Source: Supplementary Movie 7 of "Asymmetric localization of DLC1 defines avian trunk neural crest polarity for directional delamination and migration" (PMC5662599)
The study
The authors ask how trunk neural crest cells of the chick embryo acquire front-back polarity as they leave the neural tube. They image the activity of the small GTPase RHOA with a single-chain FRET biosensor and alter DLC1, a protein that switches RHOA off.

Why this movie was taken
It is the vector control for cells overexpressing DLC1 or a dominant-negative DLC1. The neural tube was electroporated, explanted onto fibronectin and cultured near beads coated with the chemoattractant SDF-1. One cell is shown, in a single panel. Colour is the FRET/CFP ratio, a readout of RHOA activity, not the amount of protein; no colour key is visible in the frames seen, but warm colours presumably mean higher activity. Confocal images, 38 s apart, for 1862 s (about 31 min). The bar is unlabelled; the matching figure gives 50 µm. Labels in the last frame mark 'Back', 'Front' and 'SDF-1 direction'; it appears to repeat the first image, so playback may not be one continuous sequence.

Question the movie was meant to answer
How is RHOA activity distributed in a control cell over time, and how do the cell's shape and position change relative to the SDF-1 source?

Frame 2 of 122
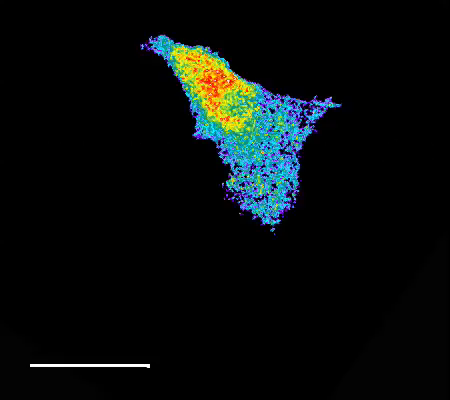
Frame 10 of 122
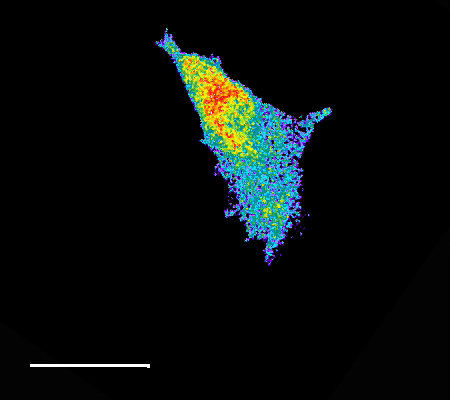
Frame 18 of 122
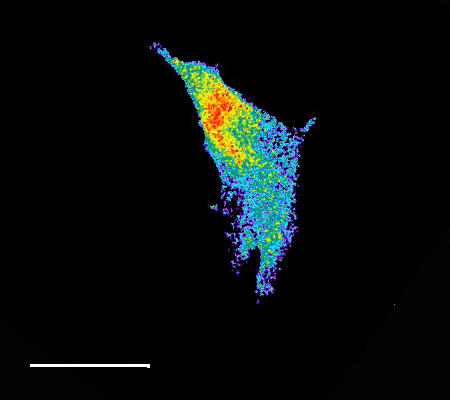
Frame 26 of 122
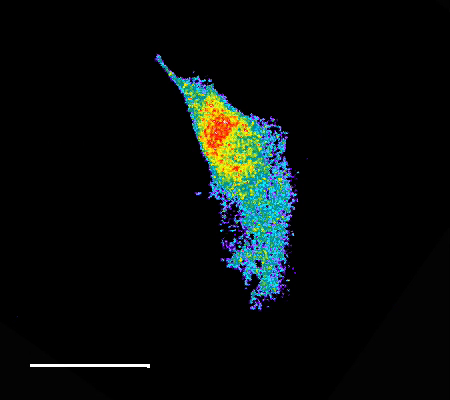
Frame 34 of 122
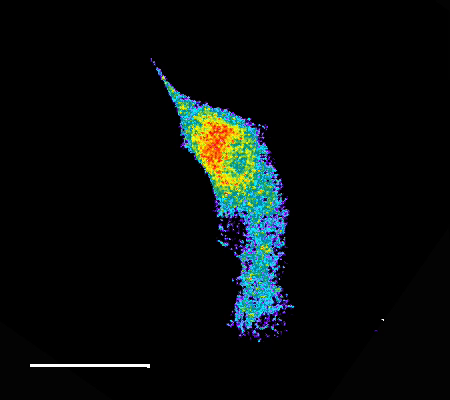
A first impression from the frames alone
RHOA activity peaks in a crescent behind and beside the probable nucleus, not at the rear edge. Frames show: the highest ratio lies just behind and to one flank of a low-ratio oval. A thinner raised rim curls round the oval's forward side, and the whole pattern travels with the body for about 31 min. The tail tip and strand stay low. Known: the usual picture is that RHOA-ROCK-myosin contracts the rear, and it does not require a juxtanuclear peak. Inference: 'rear RHOA' in this cell may be organised around the nucleus, Golgi or centrosome, with the body pulled from behind the nucleus and the tail a passive tether. Thickness, endomembrane sensor pools or weak signal at the edges could also create the crescent.

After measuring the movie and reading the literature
Rear RHOA signal sits beside the nucleus
In one crawling chick neural crest cell, the strongest RHOA sensor signal forms a patch behind and beside the probable nucleus and travels with the cell body for 31 minutes; the paper already shows this patch as its 'rear' RHOA, and what causes it or what it does is untested.

What this movie cannot test comes first: whether the crescent is RHOA activity rather than thickness or sensor location, which organelle lies there, and whether it pulls the cell. There is no RHOA-insensitive sensor, marker or raw channel.

What is seen, in one cell over 50 consecutive frames, is a stable patch of high sensor ratio beside a low oval, probably the nucleus. The hottest 3% of the cell averages 1.91 and the oval 1.32. The patch keeps 9.7 +/- 1.0 um from the oval while both advance 31-34 um, and lies about 38 um from the tail tip. It is a thick rear-and-flank crescent; the thinner rim runs along one flank, and straight ahead the signal is close to the oval's own value. The tail reads low, but so does everything at the display floor.

'Not at the rear edge' is only partly secure. The peak is far from the tail tip, but its 8.8 um distance to the cell margin is not very different from the 6 um that the same measure gives late in Movie 3, where the hot zone visibly fills the rear.

Elsewhere, 3 of 3 unperturbed cells show a one-sided patch beside a low oval, and in 2 of 3 it is behind from the start. In Movie 3 it begins on the labelled front side and becomes the rear after reversal. Only Movie 1 gave a usable oval track. Of two perturbed cells, the badly migrating DLC1 cell keeps a faint crescent and the DN-DLC1 cell has patches at both ends.

Artefact remains a serious rival. Ratio rises with edge depth, the pinhole was open and signal is sparser ahead. Against it, the oval is deeper than the peak yet lower, and at similar radius the rear reads about 1.9 against 1.3-1.4 ahead. A depth-matched comparison agrees (1.69 vs 1.16) but its two regions are not symmetric.

The source paper already holds most of this. Its cartoons colour the zone between nucleus and tail, Fig. 4h shows this cell's crescent, DLC1 fills the space ahead of the nucleus in other cells, and the Discussion proposes an ER or endosomal rear-cell-body pool and cites perinuclear activation by GEF-H1. Reviewers saw perinuclear and lateral signal. Figs 3, 5, 7, 8 and supplementary figures were not opened. Outside it, an inner RhoA ring is known in HeLa cells (PMC2603592).

My conclusion: a genuine image feature, most likely the paper's own rear-body pool (about 50%). Left as new are a measured offset and profile in one cell.

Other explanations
1. Thickness, background or weak peripheral signal makes most of the crescent: about 30%. For: maximum pinhole; dropout 3.8% ahead vs 0.2% behind; ratio correlates with edge depth, mean r = 0.35, about 0.5 late, and also in the other cells (0.17-0.53); a crescent of about 1.34 vs 1.16 persists in the DLC1 cell. Against: the oval lies deeper (32 px) than the peak (21 px) yet is lower; at similar radius from the oval the rear reads about 1.9 and straight ahead 1.3-1.4; at 18-26 px depth behind vs ahead is 1.69 vs 1.16. That last test is imperfect: its 'ahead' region starts 35 px in front of the oval, and its 'behind' region includes part of the oval. Edge depth is only a proxy for thickness.
2. A Golgi, centrosome or other juxtanuclear hub organises the peak: about 7%. For: stable 9.7 um offset in 1 cell; similar geometry in Movie 1. Against: no marker; in Movie 3 the hot zone becomes a broad rear cap; a weak crescent exists in a badly migrating cell.
3. Ordinary cortical rear contraction, with edge and tail lost to the display floor: about 10%. For: edge and tail read at the floor; the warm zone nears the tail neck early; the centre-to-edge measure cannot rule it out (Movie 3). Against: the maximum lies beside the oval, well away from the tail tip.

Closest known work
Nearest: PMC5662599 (opened; the source). Same cell, same pool, called cytoplasm of the rear cell body, with an ER/endosome proposal. Left as new: only the measured offset (9.7 um), the angular profile, and the reminder that 'rear' means the half behind the nucleus.
Nearest outside it: PMC2603592 (passages opened). RhoA FRET in HeLa cells shows two concentric high rings, the inner one assigned to the zone where lamella flow meets cell-body flow. Same: an inner, non-edge zone. Different: Raichu sensor, HeLa, also high at both edges, no one-sided crescent.
PMC7380942 (passages opened): RhoA steadily high in cell body and rear, oscillating at the front; no nuclear focus.
PMC4857094 (passages opened): after nocodazole RhoB activation starts perinuclear, RhoA/C peripheral, in endothelial cells.
PMC12404997 and PMC12822358: search openings only, not opened.

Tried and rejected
RGB-distance decoding put purple edge pixels at the top of the scale; replaced by hue. Automatic oval detection jumped in Movies 2, 3 and 9, so those oval distances are not used. Edge depth alone was tested and does not reproduce the pattern, with the region asymmetry stated under rivals. Centre-to-edge distance as proof of 'not at the rear edge' was dropped because Movie 3 scores similarly. Spliced playback within frames 2-51 was looked for and not found. Tail activity is untestable at the display floor.

